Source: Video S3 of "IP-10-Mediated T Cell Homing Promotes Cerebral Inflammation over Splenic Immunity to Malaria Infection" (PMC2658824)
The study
The authors infect C57BL/6 mice with the rodent malaria parasite Plasmodium berghei ANKA, a model of cerebral malaria, and test what the chemokine IP-10 does in the disease, using neutralising anti-IP-10 antibodies and IP-10 knockout mice.

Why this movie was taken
It is one of three intravital recordings of brain surface vessels (naïve mouse; infected mouse given isotype control antibody; infected mouse given anti-IP-10). This is the infected, anti-IP-10-treated mouse, day 5 after infection, anaesthetised and viewed through a craniotomy. The single greyscale panel shows a pial postcapillary venule. Injected rhodamine 6G fluoresces in circulating leukocytes; the authors note that it can also label parasitised red blood cells. A 40x water immersion objective was used; there is no scale bar, but the venules studied were 25–50 µm wide. The printed clock runs from 12:56:35 to 12:56:50 (about 15 s; 379 frames, so about 25 per second). The small square at left is not explained.

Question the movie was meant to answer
How do labelled cells behave inside the venule and at its wall in an infected mouse given anti-IP-10?

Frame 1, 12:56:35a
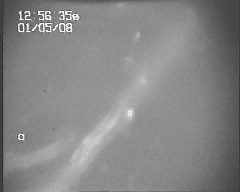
This is a pial postcapillary venule, an endothelial tube that drains blood from the brain surface and is the usual site where leukocytes leave the fast stream. In other venules, selectins slow passing cells into rolling, then chemokines displayed on the endothelium activate leukocyte integrins, which grip ICAM-1 and VCAM-1 and bring the cell to a stop. Healthy brain endothelium supports little of this. In P. berghei ANKA infection, interferon-γ drives production of IP-10 (CXCL10), which acts through CXCR3, notably on activated T cells. With IP-10 neutralised, the movie asks how much wall contact remains.

On day 5, the venule contains labelled material, and a second vessel curves alongside. The elongated, diffuse streaks in the lumen probably come from cells carried too fast to resolve within one exposure, with some glow from free or out-of-focus rhodamine. One compact, intensely labelled body sits at the venule's edge and a fainter one lies further along, so at least two are candidates for slow or arrested cells. A few others lie outside the main vessel outline, perhaps in small vessels out of focus. Rhodamine 6G can also mark parasitised red cells, so identity is unproven, and only later frames can separate adhesion from passage.

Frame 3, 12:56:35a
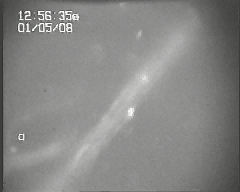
The venule carries two populations that move at very different speeds: a fast central stream, and two cells that do not travel with it. In under a tenth of a second, the streaks in the lumen are completely replaced, so perfusion is brisk and those cells cross too fast to follow; flow direction cannot be read. The intensely labelled body at the venule's edge and the fainter one further along keep their places relative to each other and the vessel. They shift only slightly, as does a labelled body outside the vessel, so the tissue probably moved with pulse or breathing.

Staying put against this shear suggests that both are held by the wall, probably through selectin or integrin bonds, although the interval is too short to separate firm arrest from slow rolling. The second body brightens and then dims, perhaps because streaming cells pass over it. If these are leukocytes, blocking IP-10 has not abolished wall contact.

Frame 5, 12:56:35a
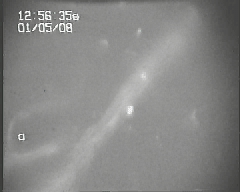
The neighbouring small vessel is also perfused: passing labelled material now traces a tight hairpin, where only its lower limb was clear before. A streak fills the bend and then the upper limb shows faintly, so cells are crossing it quickly, although the streaks cannot be matched well enough to give flow direction. In the venule the stream again turns over completely, so neither vessel looks plugged at this moment.

The two wall candidates still stay with the tissue. Both shift slightly the same way as the small body outside the venule, which fits pulsation or breathing rather than rolling. The further one changes outline briefly, probably because stream cells overlap it. Adhesion bonds remain the likeliest hold, but this is still only a fraction of a second.

Outside the venule, one diffuse body sharpens and changes position more than its neighbours, and another appears on the opposite side. These may be cells threading capillaries, although a slight focus shift could contribute.

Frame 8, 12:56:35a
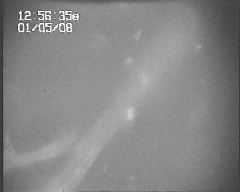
The two wall candidates hold on while separate files of cells or plasma sweep past them. Several fine parallel streaks briefly fill the venule next to the intensely labelled cell, and then most are gone, with signal left mainly along one margin farther from that cell. No single streak can be followed from one moment to the next, so flow direction still cannot be read. Both held cells shift together with a labelled body outside the venule, so tissue motion explains the displacement and there is no sign of rolling. They also dim and blur together, more likely a focus change than loosening adhesion.

Label in the side vessel's lower limb now reaches almost to the venule, so it may be a tributary converging here, though the vessels could simply overlap. Outside, one faint body beside the venule brightens at the place it occupied at the start, just as the wall cells blur. It is therefore probably a stationary cell at another depth coming into focus, perhaps lodged in a capillary, and not one in transit. Two others sharpen, then fade, either by leaving or by going out of focus.

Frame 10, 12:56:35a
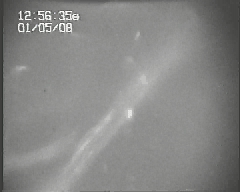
The intensely labelled wall cell keeps its hold even as labelled material races along its own side of the venule. A streak briefly runs along that margin and appears to meet the cell, then is gone within about one video frame (roughly 0.04 s), leaving the cell in place. A new broken streak then lies along the opposite margin. Cells can therefore travel close to either wall without being caught, which fits capture that depends on adhesive bonds and the cell's activation state, not on proximity alone. The streaks may still run above or below the wall cell, so a collision is not proven.

Both wall candidates become crisp again without changing position, supporting the earlier view that their dimming was a focus change and not loosening adhesion. Label in the side vessel's bend fades as that passage clears. Far from the venule, a short, elongated body appears, probably a cell crossing a small vessel, while a faint one beyond the venule's far end disappears.

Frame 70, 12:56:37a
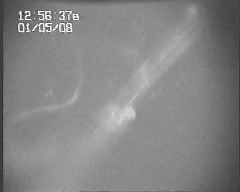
A third labelled cell has been caught at the venule wall and is probably rolling. The wall upstream of the first cell is bare until about 12:56:37, when a large body appears within about 0.1 s, so it probably came out of the fast stream. Measured against the first wall cell, which removes tissue motion, it then advances toward that cell for about a third of a second. Taking the venule as 25-50 µm wide, this is roughly 75-150 µm/s, while streaks of much faster material keep passing. It then brakes, perhaps to 15-35 µm/s, though blurring makes the later figure rough. Rolling neutrophils in mouse cremaster venules average about 45-65 µm/s (PMC3603207, PMC5666844), so selectin-supported rolling that slows fits. Flow therefore runs from this cell toward the further wall candidate.

The first wall cell has held for nearly three seconds against flow, strengthening the case for firm adhesion. Its enlargement and apparent merger with the newcomer come from a focus change, not spreading, and the further candidate can no longer be judged. Blocking IP-10 has therefore probably not removed every capture step, although rhodamine 6G alone cannot prove these are leukocytes.

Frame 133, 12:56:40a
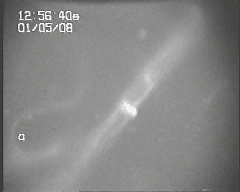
The third cell has braked from rolling to a near standstill beside the first wall cell. It stays in view throughout: soon after 12:56:38 it closes on the first cell at roughly 13-26 µm/s, and from about 12:56:39 it creeps at only about 2-3 µm/s, level with it across the venule. The two intensely labelled bodies keep almost the same relative positions for about two seconds while fast streaks pass. In other venules, such slowing follows chemokine-triggered integrin activation; here another chemokine could be acting, or the newcomer may be sticking to or sheltered by the held cell. Because the track is unbroken apart from brief blurring, replacement by a different cell is unlikely.

The further candidate is visible again in its old place, supporting arrest over about five seconds. Blood still streams past all three, so they do not plug the venule. Across from the side vessel, a bright elongated cell crosses the tissue at probably a few hundred µm/s, apparently through a capillary, then fades to a faint streak.

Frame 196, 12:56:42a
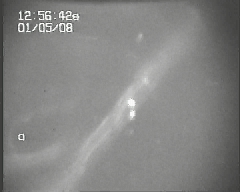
The third cell's near standstill was temporary: it has begun to move along the venule wall again, slowly. It stayed level with the first wall cell and almost touching it until about 12:56:41; since then it has slipped past, toward the further candidate, leaving a clear gap. The net advance is roughly 8-16 µm, at about 5-9 µm/s, far below its arrival speed and in the same direction. Slow rolling fits best: in other venules, intermediate-affinity integrin bonds supplement selectins and brake a cell without locking it. The gap also makes simple sticking to the first cell less likely, at least as a lasting bond.

The first cell and the further candidate keep their places relative to each other for about seven seconds, consistent with firm adhesion. Streaks still pass all three, so flow continues. With IP-10 neutralised, some firm adhesion and probably slow rolling persist, if these are leukocytes.

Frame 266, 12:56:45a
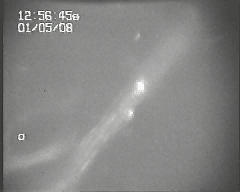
The third cell keeps rolling slowly along the venule wall, while the first wall cell still holds firm after about ten seconds. The gap between them has more than doubled in about three seconds. Taking the venule as 25-50 µm wide, that is roughly 9-17 µm/s, a little faster than before and in the same direction. It can be followed without a break, so this is one cell, not a succession of newcomers. Crawling looks unlikely, because crawling leukocytes in other venules cover only about 10 µm per minute. Slow rolling fits better: selectin bonds, and perhaps partly activated integrins, form and break as flow pushes the cell. The spacing does not measurably change over the last third of a second, so it may be pausing again.

The large body now lies almost over the further candidate's site, so that cell's continued adhesion cannot be judged at this moment. Streaks still pass both cells, and the small vessels beside the venule fill and clear, so blood keeps flowing. Wall contact thus persists with IP-10 neutralised, if these are leukocytes.

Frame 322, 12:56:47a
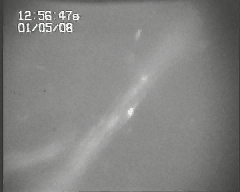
The third cell has let go of the wall. For about 1.3 s it stays almost still next to the further candidate, creeping at only 2-5 µm/s, and then it leaves that place within a single video frame as the clock turns to 12:56:47. At that moment a compact body appears farther down the venule and continues in the flow direction, at first probably 1-2 mm/s and then roughly 150-300 µm/s, until it leaves view. This is probably the same cell, re-entering the stream and then touching the wall again. It had been held back by the wall for nearly ten seconds with two near stops, so even long slow rolling was not a committed step toward arrest. In other venules, selectin bonds often break before a chemokine signal locks integrins.

With that body gone, a small, fainter cell shows at the further candidate's site, supporting its adhesion. It and the first wall cell keep their places for about 12 seconds while streaks pass, so both are probably firmly arrested. Outside the venule, a labelled cell elongates around a capillary bend within about 0.1 s, at very roughly 400-750 µm/s. With IP-10 neutralised, wall contact ranges from transient to stable, assuming these are leukocytes.

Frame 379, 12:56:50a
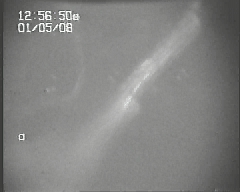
A second cell has rolled along the same wall lane, while the first wall cell has stayed firmly arrested for the whole recording, about 15 seconds. The roller appears at the upstream end at about 12:56:48 and advances to the level of the first cell in about 0.9 s, at roughly 90-180 µm/s, much faster than the earlier slow roller. Its swelling into a large disc on the way is defocus. It then blurs beside the first cell, and about 0.1 s later a diffuse body lies at the further candidate's site, hesitates briefly, and slips on downstream at several hundred µm/s. That is probably the same cell detaching, though the blurred jump leaves room for another. Rolling therefore recurs here, at different speeds in different cells.

The first cell's late swelling into a pale disc is also defocus, not spreading, because the vessel blurs with it while a small side vessel sharpens. The fainter, further cell also held until focus was lost, then cannot be judged. In the side vessel, label runs on from the hairpin, along the next limb and round a second bend in about 0.15 s, so flow direction there is now probable.

If these are leukocytes, neutralising IP-10 leaves two stable contacts and some rolling, perhaps through other chemokines, without plugging the venule.

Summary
A pial venule carries blood off the brain surface, and its endothelium can slow passing leukocytes through selectins, then stop them once chemokines activate their integrins. Here most labelled material streams past too fast to follow, yet two cells stay at the wall. The first holds from 12:56:35 to 12:56:50, shifting only with a rhythmic tissue movement. The fainter, further cell keeps its site until about 12:56:50, hidden only when another cell or a focus change covers it.

Two more cells roll in the flow direction, from the first cell toward the further one. One is caught at about 12:56:37 and arrives at roughly 75-150 µm/s. It creeps beside the first cell at 2-3 µm/s, rolls on at 5-17 µm/s, and almost stops next to the further cell. At about 12:56:47 it leaves abruptly, after nearly ten seconds at the wall. The second appears at about 12:56:48, rolls at roughly 90-180 µm/s and has probably left by 12:56:50. Speeds assume a venule 25-50 µm wide. Flow never stopped.

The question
Largely answered for this venule. In this infected, anti-IP-10-treated mouse, most labelled cells pass without visible wall contact, two roll and leave, and two stay arrested without blocking flow. The two companion movies give the comparison. The isotype-treated infected venule carries more than 20 labelled bodies in place for most of its 15 s; the same count finds two in this venule, and no clear held cell for most of the naïve recording. The movies therefore fit much less adhesion after IP-10 was neutralised, though not its abolition. Four limits remain: rhodamine 6G may mark parasitised red cells; 15 s is shorter than the 30 s used to score adhesion in pial vessels (PMC3118350); each condition is one venule, of different shape; and less adhesion does not show which step IP-10 controls.

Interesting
1. The slow roller almost stopped twice, each time next to an arrested cell, and then moved on. Both arrested cells may sit on patches of more adhesive endothelium, or may slow others by contact or by disturbing flow. The two stops are clear, the cause a guess. Test by labelling CXCR3+ T cells and monocytes separately, imaging ICAM-1 and VCAM-1, and blocking LFA-1 or VLA-4.

2. Several labelled bodies outside the venule reappear in almost the same places, one at 12:56:35 and 12:56:45, others at 12:56:37 and 12:56:50. They could be cells lodged in capillaries, including parasitised red cells, or cells already in the tissue. Their persistence is likely, their location unknown. Test with a plasma tracer, GFP-expressing parasites and two-photon depth imaging.

3. The tissue oscillates about 2.8 times per second, more like breathing than heartbeat in an anaesthetised mouse. I am moderately sure. Such motion could distort short-interval rolling speeds unless they are measured against an arrested cell; recording respiration and ECG, then registering frames, would test this.

